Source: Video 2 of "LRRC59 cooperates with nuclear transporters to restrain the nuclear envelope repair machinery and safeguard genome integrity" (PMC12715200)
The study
The authors use proximity proteomics and live imaging in human cell lines to find proteins that work with the nuclear envelope sealing machinery, and test what the membrane protein LRRC59, present in the endoplasmic reticulum and inner nuclear membrane, does there.

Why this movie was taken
It belongs to the experiments on how the nuclear envelope reforms around mitosis. RPE1 cells (human retinal pigment epithelial line) stably express LEMD2-APEX2-mCitrine (green), which reports the inner nuclear membrane protein LEMD2. DNA is stained with SPY-650 (grey/white). Top row: control siRNA (siCon); bottom row: siRNA against LRRC59 (siLRRC59 1). Left: LEMD2 alone; right: overlay with DNA. Spinning-disk confocal, 60x objective; printed clock 0 to 116 min over 59 frames, about 2 min apart. What 0 min marks is not stated for this movie. Scale bars 10 µm.

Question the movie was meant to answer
Where is LEMD2 over time as cells pass through mitosis, and does this differ between control and LRRC59-depleted cells?

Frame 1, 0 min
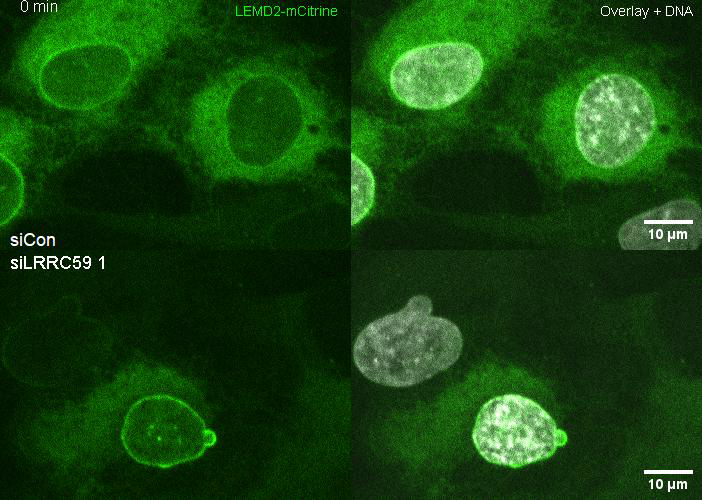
The nuclear envelope is a double membrane continuous with the ER, and its inner face is tethered to lamina and chromatin. LEMD2 is one of the inner membrane tethers. In other work, it binds the chromatin protein BAF and recruits CHMP7 and ESCRT-III, which close holes in the membrane. When the envelope breaks down at mitosis, such proteins normally disperse into the ER, then return to chromatin in anaphase as the envelope reforms and seals. The experiment asks whether losing LRRC59 changes LEMD2's departure or return.

Both rows are still before breakdown: LEMD2 forms a continuous rim around each focal nucleus. The DNA of the rounder control nucleus and of the bright depleted nucleus is gathered into coarse clumps, so both are probably in late G2 or early prophase. The control cell also holds much LEMD2 in the surrounding ER, whereas in the depleted cell the rim and a few intranuclear spots dominate, perhaps membrane infoldings.

The depleted nucleus carries a small LEMD2-rich bleb with little visible DNA, and its dim neighbour has a DNA-filled bulge. These could mark a weakened envelope or an earlier faulty division, but a few cells with uneven reporter expression cannot tie them to LRRC59 loss.

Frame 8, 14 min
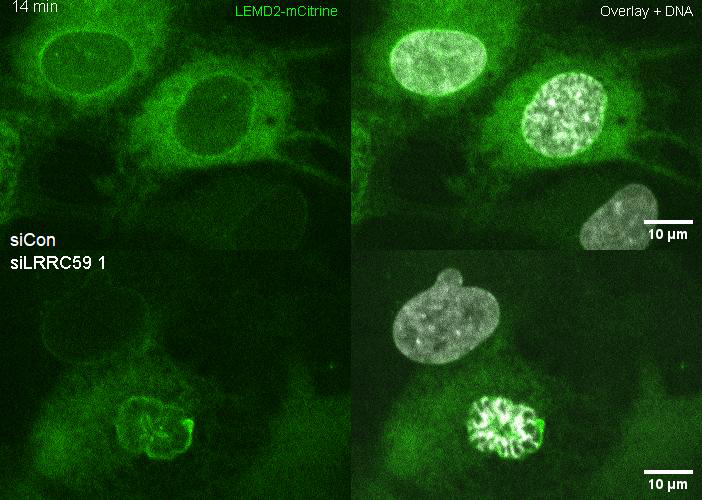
The depleted cell has gone from prophase into envelope breakdown, while the control cell is still in prophase. In the depleted nucleus, chromatin compacts steadily into threads inside an intact, smooth LEMD2 rim up to 12 min. By 14 min the rim has dimmed, buckled inward and become discontinuous, with LEMD2 strands running among distinct chromosomes.

Such a switch within one 2 min step fits mitotic kinases such as CDK1 loosening the lamina and inner membrane tethers, after which LEMD2 can spread into the ER. The deep indentations may reflect dynein on microtubules pulling the envelope, as known in other cells, but microtubules are not labelled here. A bright LEMD2 patch persists at the former bleb, perhaps because its membrane is slower to disperse.

The control's chromatin also coarsens and its rim stays closed, supporting the earlier staging. The depleted cell began further along, so its earlier breakdown does not show an LRRC59 effect.

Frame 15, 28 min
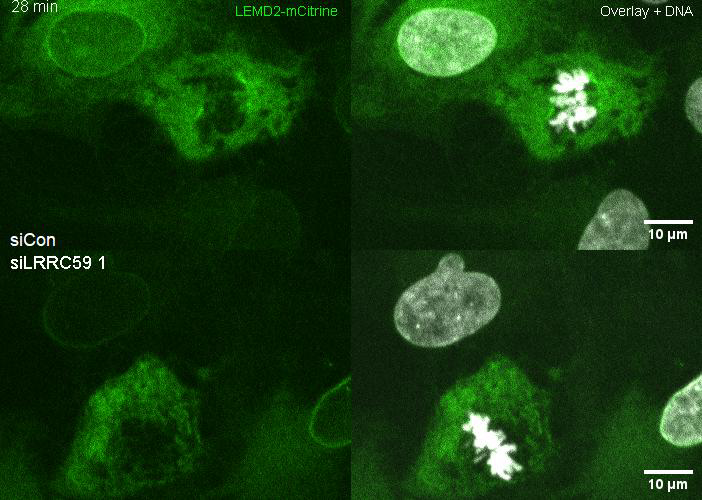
Both cells have now dismantled their envelopes and released LEMD2 into the mitotic ER. The control follows the depleted cell's route: its closed rim folds inward from 18 min, LEMD2 strands cross the nucleus at 20 min, and by 24 min only fragments lie among condensed chromosomes. These gather in the middle of a chromosome rosette at 26 min, perhaps carried by microtubules, and a few strands still touch the forming plate at 28 min.

The depleted cell loses its rim and bleb patch within a few minutes and has a compact plate by 24 min. LEMD2 then fills a peripheral network but leaves a dark zone around the chromosomes, probably the spindle, which excludes ER in other cells. Keeping membrane off chromosomes probably helps them align and segregate.

From rim collapse to plate takes roughly 6–10 min in each, so LEMD2's departure shows no obvious dependence on LRRC59 here. Nearby interphase nuclei keep their rims, so the release is tied to mitosis.

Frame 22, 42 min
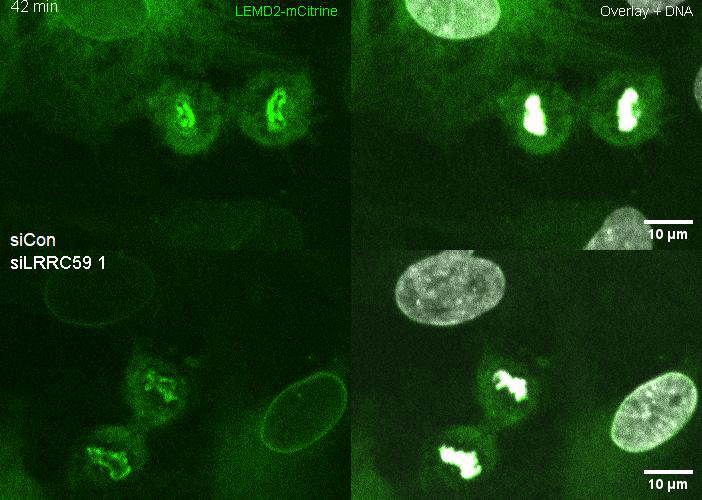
Both cells have gone through anaphase and brought LEMD2 back onto their chromatin. LEMD2 stays in the ER outside the spindle through metaphase, and the last strands by the control plate clear by about 32 min. Sister chromatids separate in both cells by 38 min, presumably as separase cuts cohesin and CDK1 activity falls. At 40 min the furrow has pinched the cells, yet LEMD2 is still mainly in the ER.

By 42 min LEMD2 lines both faces of each chromatin mass while the surrounding ER dims, suggesting transfer from the ER pool. Loss of mitotic phosphorylation probably lets BAF bind DNA and capture LEMD2 on arriving membrane.

This first return happens in the same 2 min step with or without LRRC59. The control signal is brighter and more compact; the depleted signal follows wavier chromatin, but expression also differs. The depleted cell took about 24 min from breakdown to anaphase, against 14–18 in control, whose rim still looked closed when strands first crossed the nucleus at 20 min. That gap is too little to interpret from one cell each.

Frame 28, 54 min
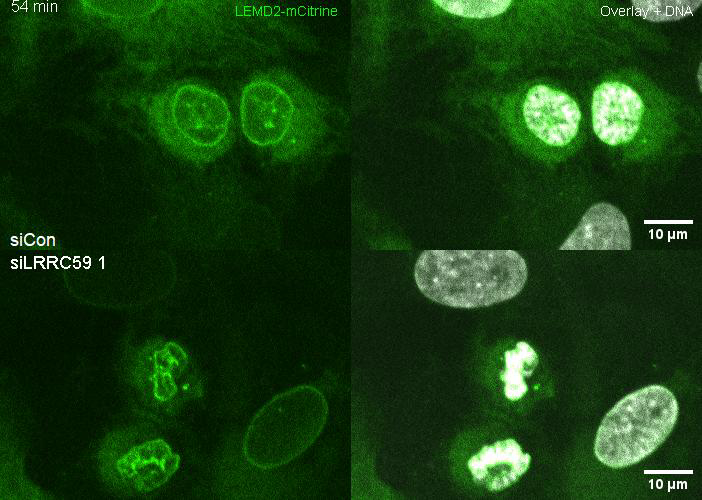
The two cells now diverge: the control daughters thin out LEMD2 as they build round, growing nuclei, while the LRRC59-depleted daughters load more LEMD2 onto irregular chromatin and keep it there. In control, LEMD2 on chromatin falls from about 2.6 times the nearby cytoplasm at 42 min to 1.6–1.8 times at 54 min, as a closed-looking rim forms by 48–50 min. In the depleted daughters it brightens further by 44 min and is still 2.8–3.7 times at 54 min.

Chromatin swells mostly toward the spindle poles, so LEMD2 coating the pole-facing surface becomes enclosed in the control nuclei and the rounder depleted one. LEM2 and ESCRT-III gather in such core regions near spindle fibres in other work (PMC12607486). Control reduces the enclosed LEMD2 to spots and short strands by 54 min. The rounder depleted daughter keeps a continuous bright arc, and its narrow sister keeps LEMD2 between lobes, with spots outside.

The rounder depleted nucleus still reaches about 99 µm², against 114 in control, so growth is not generally stalled; its sister reaches only 68. LRRC59 may limit LEMD2 build-up or help disperse it, much as CHMP7 does: its loss leaves persistent LEM2 clusters (PMC8324300). Wavier anaphase chromatin or the blebbed parent could also contribute.

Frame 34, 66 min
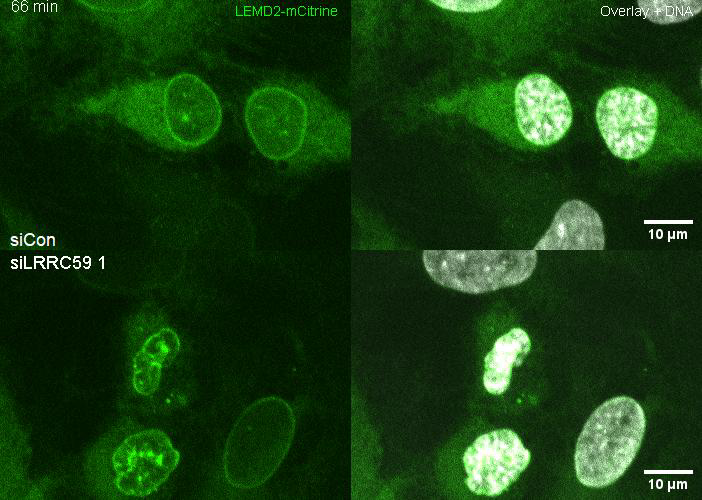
The rounder LRRC59-depleted daughter grows its nucleus to control size without clearing the LEMD2 trapped inside. Its nucleus expands from about 99 to 146 µm², within the control range of 139–152, its chromatin loosens, and LEMD2 forms a more continuous but still scalloped rim. The enclosed arc stays in place and thickens: bright internal LEMD2 spreads from about 27 to 40 µm² while that in each control nucleus shrinks from 13–17 to 6–9. Such growth suggests the envelope is closed enough to retain imported protein, though import is not measured. LEMD2 clearance can therefore lag while nuclear expansion proceeds.

Its sister stays small, narrow and lobed at about 88 µm², with dense chromatin, LEMD2 running between lobes and spots persisting outside. Because the sisters inherited the same depleted cytoplasm, local causes such as chromatin shape, unequal segregation or an edge-on view could add to any LRRC59 effect.

The control nuclei grow moderately and lose most internal LEMD2, probably as trapped membrane or LEMD2 clusters disperse into the rim. Their cells spread and move apart, as expected on entering G1.

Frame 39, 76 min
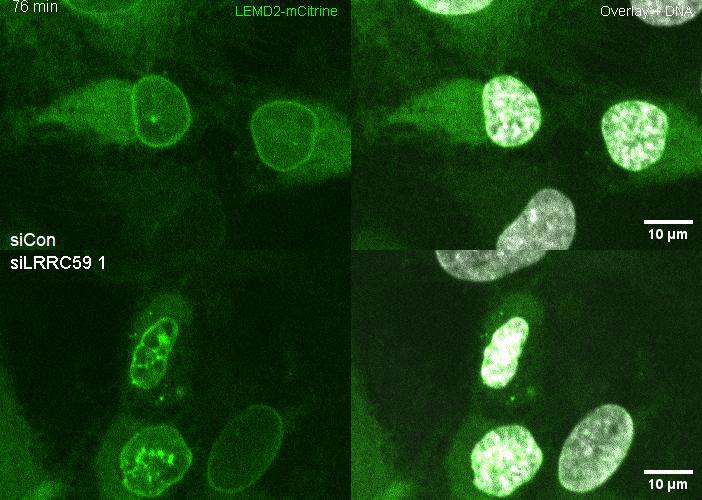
The LRRC59-depleted daughters round off their outlines, but LEMD2 stays enclosed in both nuclei. In the narrow daughter, the separate lobes merge into one smoother, elongated outline by about 74 min, while LEMD2 partitions and a bright patch still divide its dense chromatin. In its sister, the scalloped rim evens out and the central arc becomes beaded without leaving its place. The outer surface is probably smoothed by nuclear growth and lamina assembly, whereas LEMD2 caught between chromosome regions has no such force to remove it.

The internal material shows no net clearance yet. At 76 min, 34 min after LEMD2 returned to chromatin, bright internal LEMD2 covers about 22 µm² of the narrow nucleus and 39 µm² of the rounder one, little changed from 66 min, against about 7 and 2 µm² in control. Trapped folds of envelope and persistent LEMD2 assemblies like those left after CHMP7 loss both fit. Neither reading shows whether these envelopes have holes.

The control nuclei hold closed, smooth rims, with one bright persistent spot in one nucleus and fainter ones in the other, as their cells continue to separate.

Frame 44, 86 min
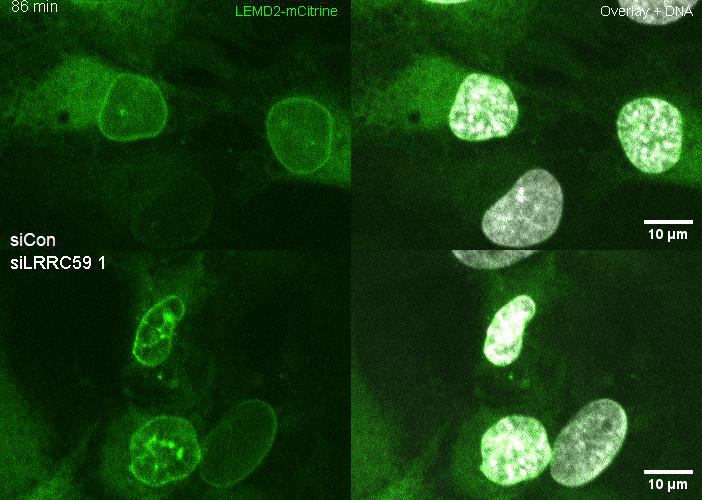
The LRRC59-depleted daughters keep smoothing their outer envelopes while the LEMD2 inside holds its pattern. In the rounder daughter the rim becomes nearly smooth and growth slows, from about 169 to 175 µm². Its internal arc separates into a few coarse segments that keep their arrangement, turning slightly with the nucleus. LEMD2 there behaves as a stable structure anchored among chromosomes rather than as folds being drawn into the rim, so outer smoothing and internal clearance seem to be separable steps, 44 min after LEMD2 returned.

The narrow daughter stays dense and partitioned. From about 80 min its far end rounds into a lobe, set off by a slight waist and holding less DNA than the rest, yet outlined by LEMD2. Local swelling at a weak part of the lamina could produce this, as could a chromosome lobe decondensing early or tilting in the focal plane. Neither a rupture nor a link to the parent's bleb is shown. Fewer LEMD2 spots remain in its cytoplasm, through reabsorption or loss of focus.

The control nuclei keep closed rims and change mainly in shape as their cells spread.

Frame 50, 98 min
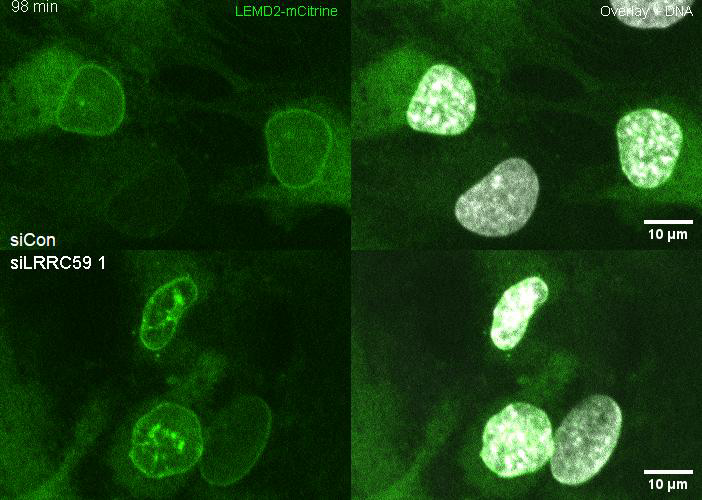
The LRRC59-depleted daughters still grow a little, and LEMD2 stays enclosed in both nuclei 56 min after it returned to chromatin. In the rounder daughter the rim is nearly circular and continuous, and the nucleus enlarges from about 175 to 189 µm². Its coarse internal segments keep the same arc, so the structure is held in place rather than breaking up. Anchorage to chromatin through BAF could do this, as could a membrane fold still joined to the rim out of the focal plane. Either way, outer smoothing continues to outpace internal clearance.

The narrow daughter enlarges by about a tenth, and its waist persists as a one-sided indentation beside the DNA-poor end. That fits gradual expansion of a poorly filled lobe better than a bleb about to burst, and LEMD2 stays around it. Bright partitions still cross its dense chromatin, and a few LEMD2 spots remain just outside.

The control nuclei keep smooth, closed rims while one continues to migrate away. One strong internal spot persists in one nucleus and weak ones in the other, so a little retained LEMD2 also occurs with LRRC59 present; the difference is in amount.

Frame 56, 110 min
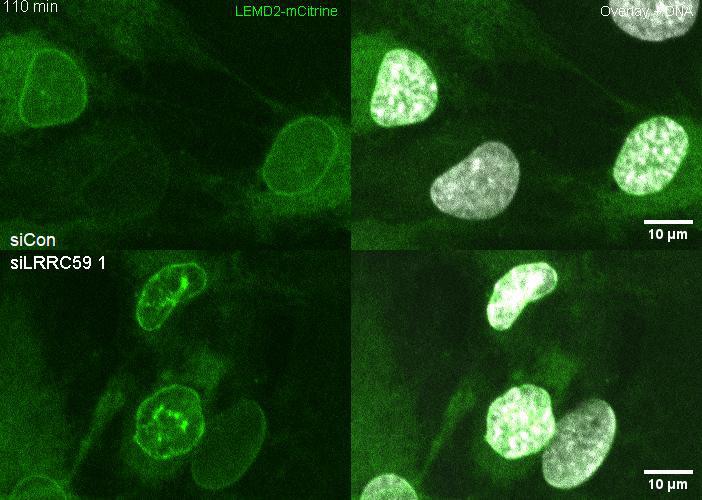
The LRRC59-depleted daughters still hold LEMD2 inside both nuclei 68 min after it returned to chromatin, and now mostly the narrow one changes. It enlarges from about 118 to 130 µm², and at about 102–106 min its DNA-poor end widens into a rounded lobe, bending the nucleus into a bean shape. LEMD2 outlines this lobe throughout, with no visible chromatin escape, so expansion still fits better than rupture. The brightest internal LEMD2 patch lies beside the indentation at the lobe's base. It may tether chromatin there and keep it from spreading evenly, while thinner partitions cross the denser body.

The rounder daughter has stopped growing in this section: its rim remains closed-looking but slightly uneven, and its internal arc keeps its arrangement and extent. Internal clearance is therefore very slow, though still not shown to be permanently blocked.

The control nuclei keep smooth rims as their cells move farther apart, and the one strong internal spot fades but remains.

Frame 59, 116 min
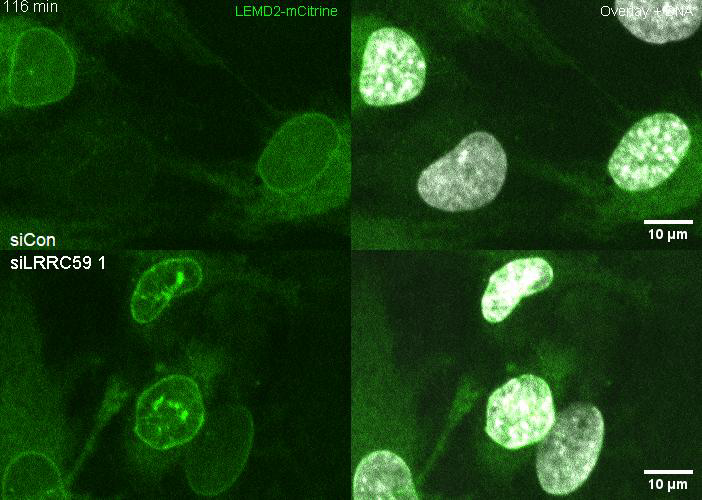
The LRRC59-depleted daughters end the movie with closed-looking envelopes but still hold LEMD2 inside, 74 min after it returned to chromatin. The rounder daughter's rim becomes slightly more even, and its internal arc keeps the same pattern, only a little reduced. The narrow daughter keeps its bean shape, dense chromatin, bright internal patch and partitions. Its DNA-poor lobe neither expands further nor spills DNA, so it is holding for now. Bright internal LEMD2 still covers about 30 µm² of the rounder nucleus and 21 µm² of the narrow one, against about 2 µm² or less in control.

The control nuclei keep smooth rims and drift with their spreading cells. Their one internal spot remains, though much weaker than 40 min ago, as expected if LEMD2 slowly disperses; bleaching could add a little.

In this pair of divisions, LEMD2's release and first return look alike with or without LRRC59, while its amount on chromatin and its later resolution into a simple rim differ. LRRC59 may therefore limit LEMD2 accumulation, help disperse it, or help reshape the membrane after recruitment. Neither sealing nor import is measured, and the depleted parent nucleus was already abnormal.

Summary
LEMD2 holds the inner nuclear membrane to chromatin, so its position follows the envelope's breakdown and rebuilding. At 0 min both cells have a closed LEMD2 rim; the depleted nucleus also carries a bleb and internal spots. The depleted cell's envelope collapses at about 14 min and the control's between 20 and 24 min, probably as mitotic kinases loosen its tethers. LEMD2 spreads through the ER and stays largely off the aligned chromosomes. Sister chromatids separate by 38 min, and at 42 min LEMD2 returns to chromatin in both cells, probably captured by BAF. In control it then thins out: closed-looking rims form by 48–50 min, nuclei swell, and most internal LEMD2 is gone by 66 min. In the depleted daughters LEMD2 brightens further at 44 min and stays concentrated on chromatin. One of them reaches control nuclear size by 66 min yet keeps an internal LEMD2 arc; the other stays small, dense and finally bean-shaped. At 116 min both still hold coarse internal LEMD2.

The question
The movie answers partly. It clearly shows where LEMD2 goes in these two divisions: nuclear rim (0 min), mitotic ER, chromatin faces (42 min), then rim again. Its release and first return look similar with or without LRRC59. What differs is how much stays and for how long: at 54 min LEMD2 on chromatin is 2.8–3.7 times the nearby cytoplasm in depleted daughters, against 1.6–1.8 in control. At 66, 98 and 116 min, control nuclei have simple rims with at most a few spots, whereas both depleted daughters retain internal patches. In the study's companion movie (Supplementary Video 1), another depleted division also shows LEMD2 returning in the same step as control but staying more enriched. This fits a role for LRRC59 in limiting or dispersing LEMD2 after recruitment. However, this movie has one division and one siRNA per condition, expression differs, and the depleted parent was already abnormal. Sealing and import are not measured.

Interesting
First, the internal arc in the rounder depleted daughter begins as LEMD2 on the pole-facing chromatin surface, becomes enclosed as chromatin swells past it, and keeps its pattern from 66 to 116 min while the rim smooths. I am confident of the persistence, less of its cause. CHMP7 loss also leaves LEM2 clusters and misshapen nuclei (PMC8324300), so slow ESCRT-dependent dispersal is one idea; trapped folds are another. Imaging CHMP7 with LEMD2, plus electron tomography, could separate them.

Second, the depleted sisters differ: one swells to control size, while the other stays narrow and dense with a DNA-poor lobe by 116 min. Poorer import or unequal chromosome segregation could explain this, but so could viewing angle; I am unsure. An NLS reporter, centromere markers and z-stacks in many sister pairs would test it.

Third, a neighbouring nucleus in the siLRRC59 field that does not divide keeps a smooth rim (42–116 min), so the defect may require passage through mitosis. This is tentative, since another neighbour is bulged and knockdown per cell is unknown. Acute LRRC59 degradation in G1-arrested versus dividing cells, with rescue, would test it.

